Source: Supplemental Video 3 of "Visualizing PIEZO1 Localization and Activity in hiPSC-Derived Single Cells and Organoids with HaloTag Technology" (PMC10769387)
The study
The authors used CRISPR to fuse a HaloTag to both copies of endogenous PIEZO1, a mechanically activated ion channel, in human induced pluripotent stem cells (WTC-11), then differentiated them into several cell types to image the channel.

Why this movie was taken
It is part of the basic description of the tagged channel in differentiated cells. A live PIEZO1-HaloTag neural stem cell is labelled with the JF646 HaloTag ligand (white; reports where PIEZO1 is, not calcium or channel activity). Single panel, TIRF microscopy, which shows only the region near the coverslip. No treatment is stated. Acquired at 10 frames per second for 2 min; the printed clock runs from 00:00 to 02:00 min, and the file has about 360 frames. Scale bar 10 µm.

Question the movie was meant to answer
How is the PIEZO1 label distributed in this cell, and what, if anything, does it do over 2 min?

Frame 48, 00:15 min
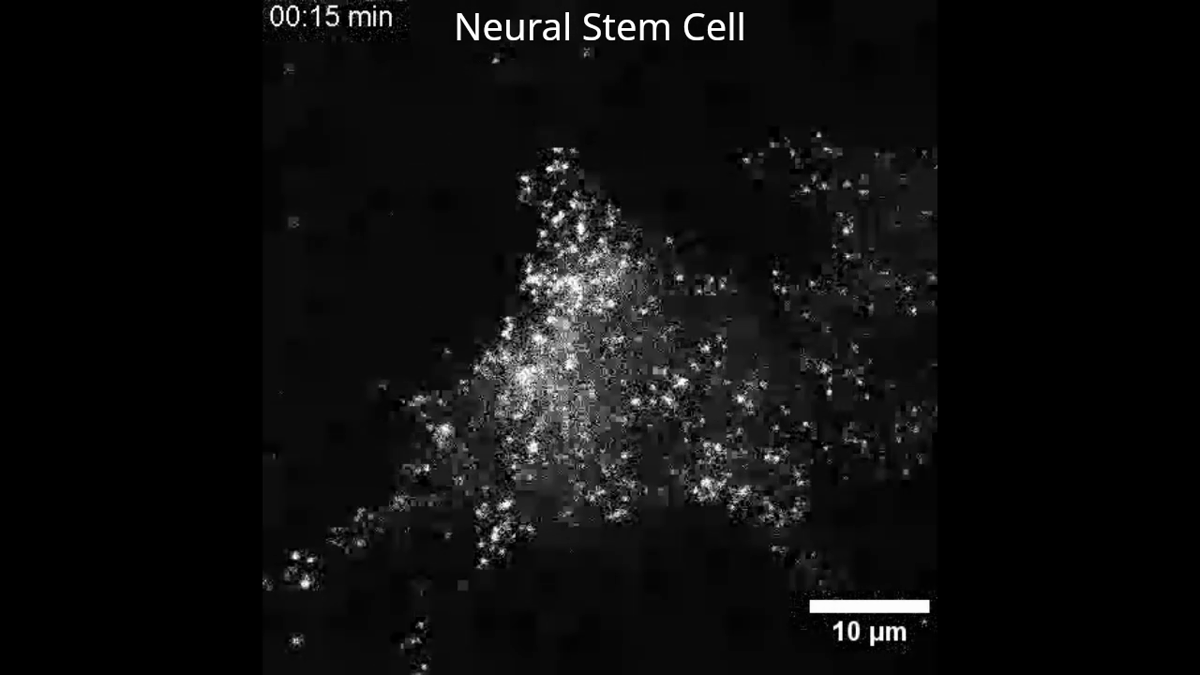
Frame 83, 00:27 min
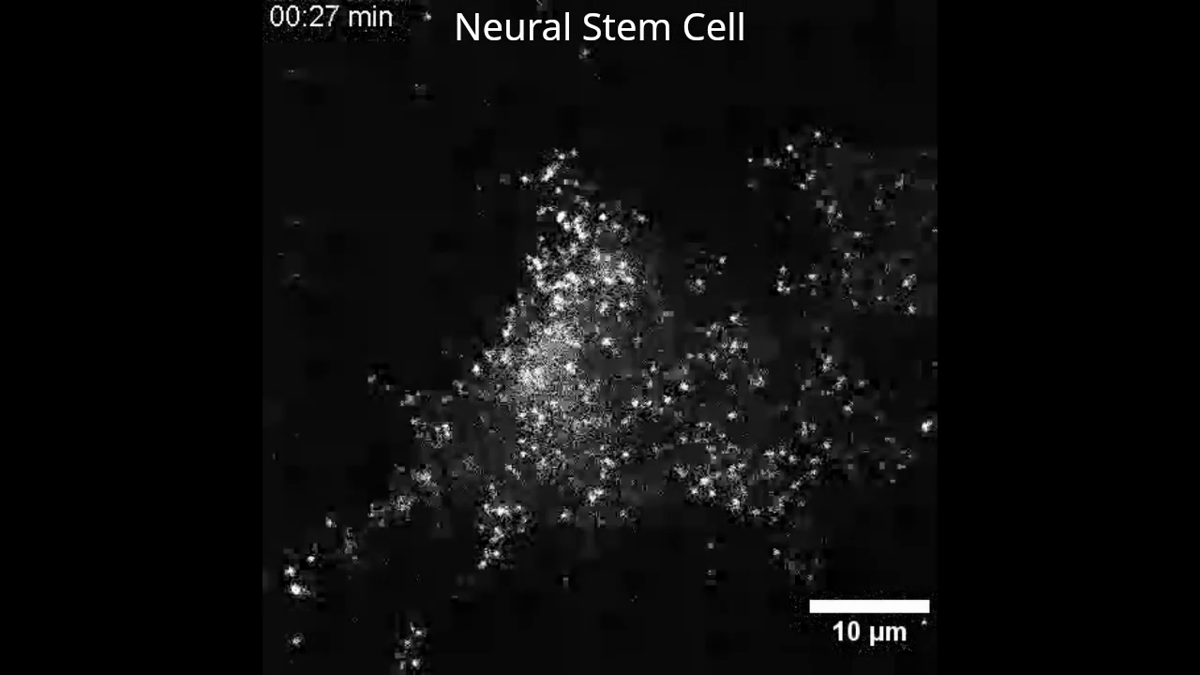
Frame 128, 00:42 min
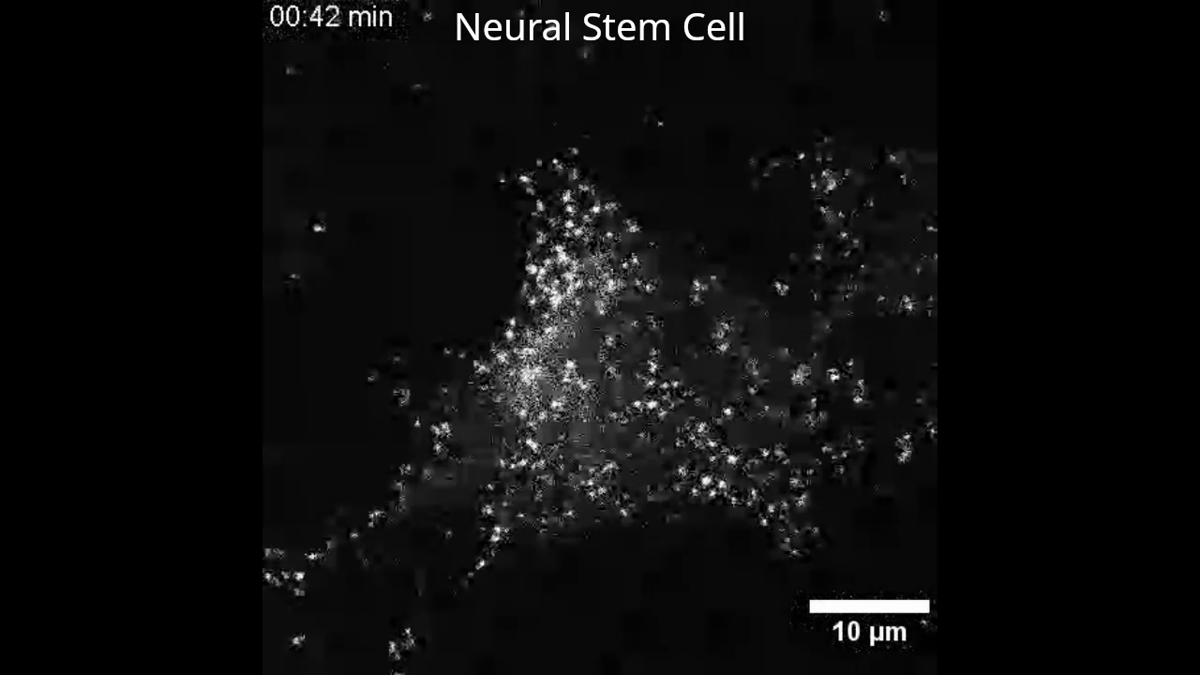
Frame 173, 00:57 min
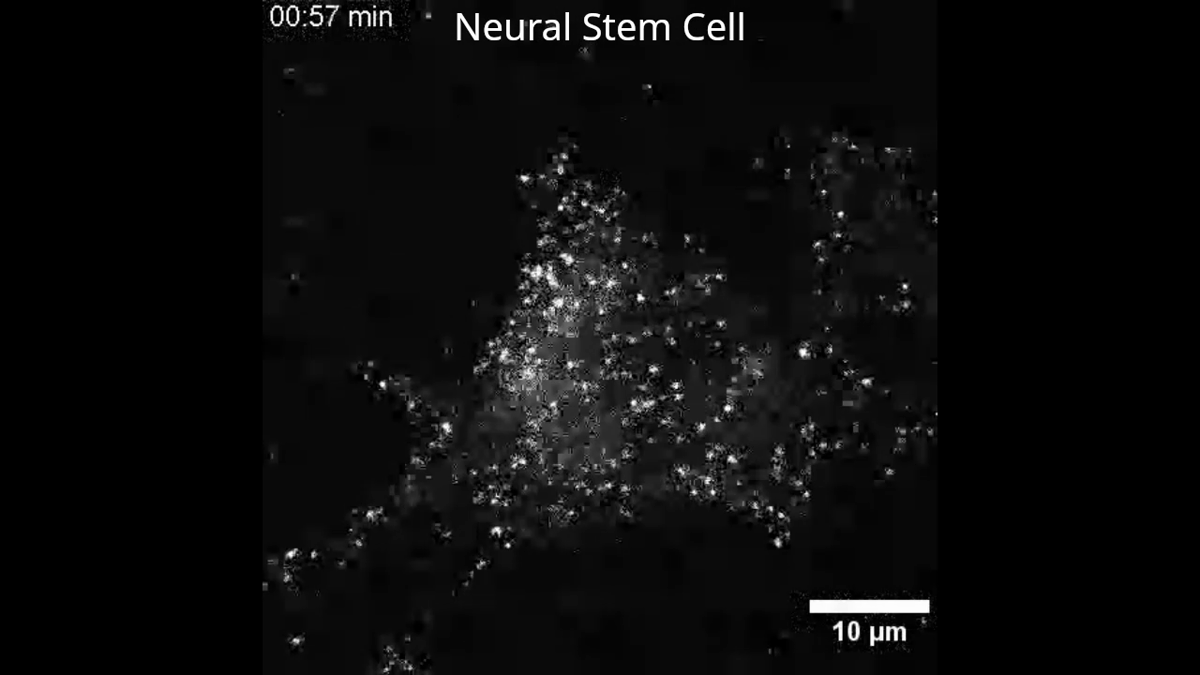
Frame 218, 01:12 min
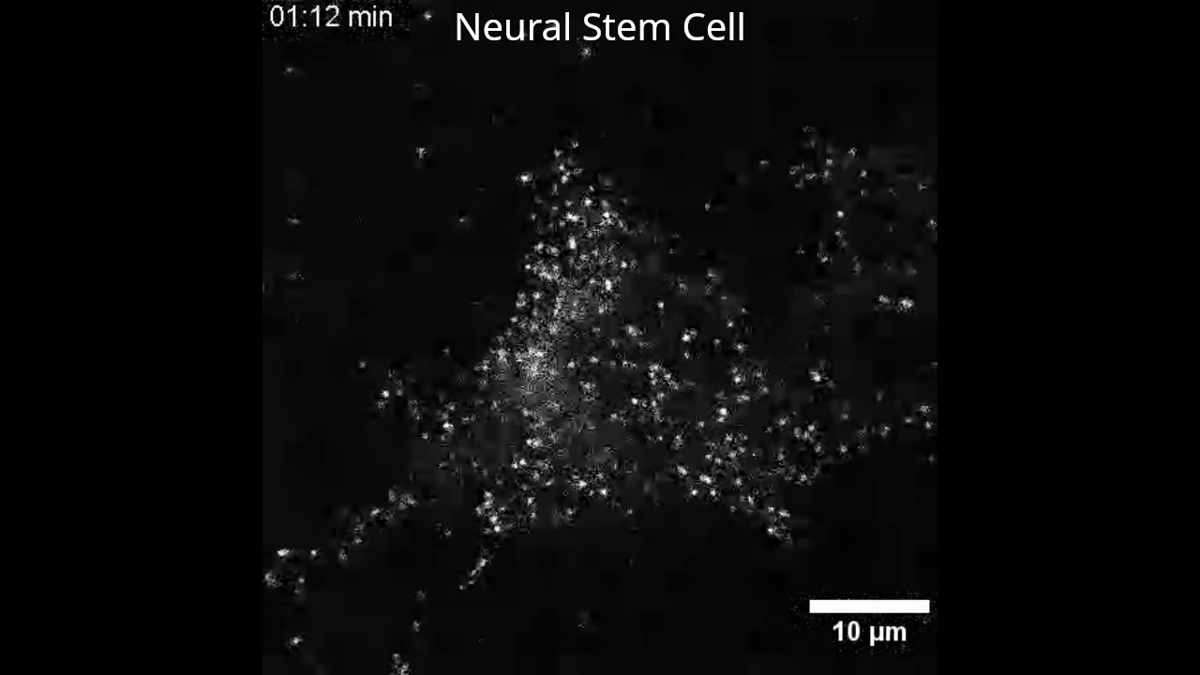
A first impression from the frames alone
PIEZO1 holds a straight, micrometre-spaced row of static sites, later with a second, roughly parallel row. Frames: three or four puncta sit in a straight row about 1.5 to 2 µm long, roughly 0.8 µm apart. The site persists for nearly the whole movie, and the row is sharpest around 01:32 to 01:49. Its middle weakens near 01:09 to 01:27 and then refills at the same place. From about 01:36 a second group lines up about 2.5 µm away, roughly parallel. Inference: refilling of fixed positions suggests discrete binding slots on a linear scaffold (adhesion, actin bundle, microtubule or an underlying fibre) rather than one cluster that happens to be slow. Both rows lie close to the pixel axis, so compression blocks may exaggerate their straightness.

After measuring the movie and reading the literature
Three lingering PIEZO1 spots, not fixed slots
In one cell, three bright PIEZO1 spots stay in a short row for most of two minutes but slide by about half to one micrometre, mainly along the row, so they are not fixed slots that empty and refill, and whether anything linear guides them is untested.

Does PIEZO1 in this neural stem cell sit on fixed binding places along a line, or do a few slow channels merely line up? One row in one cell was examined. No cytoskeletal or adhesion marker exists here, so mechanism is untested.

The row is real. Three puncta, not four, lie beside the soma and can be followed for two minutes. From about 20 s the middle one stays roughly 0.1 µm from the line through its neighbours. Spots on glass hardly move, so this is not drift.

Fixed slots are contradicted. The puncta move 0.6 to 1.1 µm, spacings change two- to three-fold, and the right punctum's first position stays empty. None of the three vanishes and returns; the middle one only dims by about half and recovers in place. Blinking, passing puncta, axial motion or encoding could cause that, and brightness in this file is unreliable. The bright part of the second row descends from a punctum present at the first frame.

Is the alignment special? By frequency, no. The lamella holds one persistent straight triplet, and chance gives 0.82, with at least one in 53% of randomisations. The test finds a planted row of four but misses streak-like fibres in Video 4. Three other movies show no excess.

By motion, possibly. All three puncta move mainly along the row (ratios 6.3, 3.0, 7.5), a second tracker agrees for two, and 0 of 59 overlapping local triplets do this along their own axis; simulated fitting bias does not produce it. This goes against my preferred reading. It was tested after seeing the row, and a row chosen for staying straight must have little sideways motion, so its weight is limited.

The paper's neural stem cell data contain an immobile class with similar displacement at 10 s (row values), except during the right punctum's inward move. The published version mentions linear organisation at the rear of another cell.

I therefore judge chance neighbours from the known slow population most likely (57%), with a linear guide along which puncta slide a serious rival (35%). Raw 10 fps data with actin and paxillin, and the along-row test fixed beforehand in more cells, would decide. The observation is partly right; the slot inference is not supported.

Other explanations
1. A linear guide (small adhesion, actin bundle, matrix fibre, membrane ridge) along which puncta slide: about 35%. For: 3 of 3 members move along the row; straight from about 20 s while spacing changes; 3 of 4 other nearest tracks within 3 µm and not on the row do not share the direction (ratios 0.58, 0.28 and 1.06, but 7.74 for the fourth), so a general local flow is not evident. Against: alignment at chance frequency, no clear common motion, no scaffold marker, post hoc axis, one row.
2. Fixed slots that empty and refill: about 2%. Against: 0 of 3 members vanish and return; occupants move by as much as the spacing; C's first position stays empty.
3. One cluster or membrane fold seen as beads: about 5%. Against: distances change independently.
4. Compression or display artefact: about 1%. Against: checks.
For B's dip: dye blinking, partial bleaching plus passing mobile puncta (seen near the row), axial motion or encoder gain; not separable here.

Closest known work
Nearest: PMC12217361, published version of the source (opened by keyword). Same: endogenous PIEZO1-HaloTag, neural stem cells, immobile puncta, some in linear organisation. Differs: linear organisation is at the rear of a migrating cell. Left as possibly new: preferential sliding along a row in the lamella, in one case.
PMC12820997 (opened by keyword): mobile and immobile endogenous PIEZO1-tdTomato; low-mobility puncta in structures reminiscent of focal adhesions. Differs: mouse cells; no row sliding in passages read.
PMC6685976 (opened by keyword): Piezo1 puncta in mouse neural progenitors widespread and mobile, not restricted to adhesions. Differs: no rows in passages read.
PMC7930019 (opened by keyword): Piezo1-GFP plaques with paxillin at ends of elongating cells. Differs: overexpression, large plaques.
PMC9750178 (abstract only): confined diffusion with hopping in red cells. Differs: cell type.

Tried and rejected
Stage drift: rejected. Duplicate frames: none. Strong block grid: not seen. Fitting bias as source of along-row motion: 0 of 8 simulations. Uniform inward flow: not found (medians -0.23, -0.06, 0.14, 0.01 µm/min by distance). Excess collinearity in Video 4 rear and front, Video 1, Video 2: p = 0.18, 0.46, 0.96, 0.74. Limits: visible rear fibres in Video 4 are missed (p 0.12-1.0), being streaks; slightly different tolerances give 2 or 1 triplets in the same window. My earlier statement that the trio is not straight before C's inward move was wrong after about 20 s and is corrected.

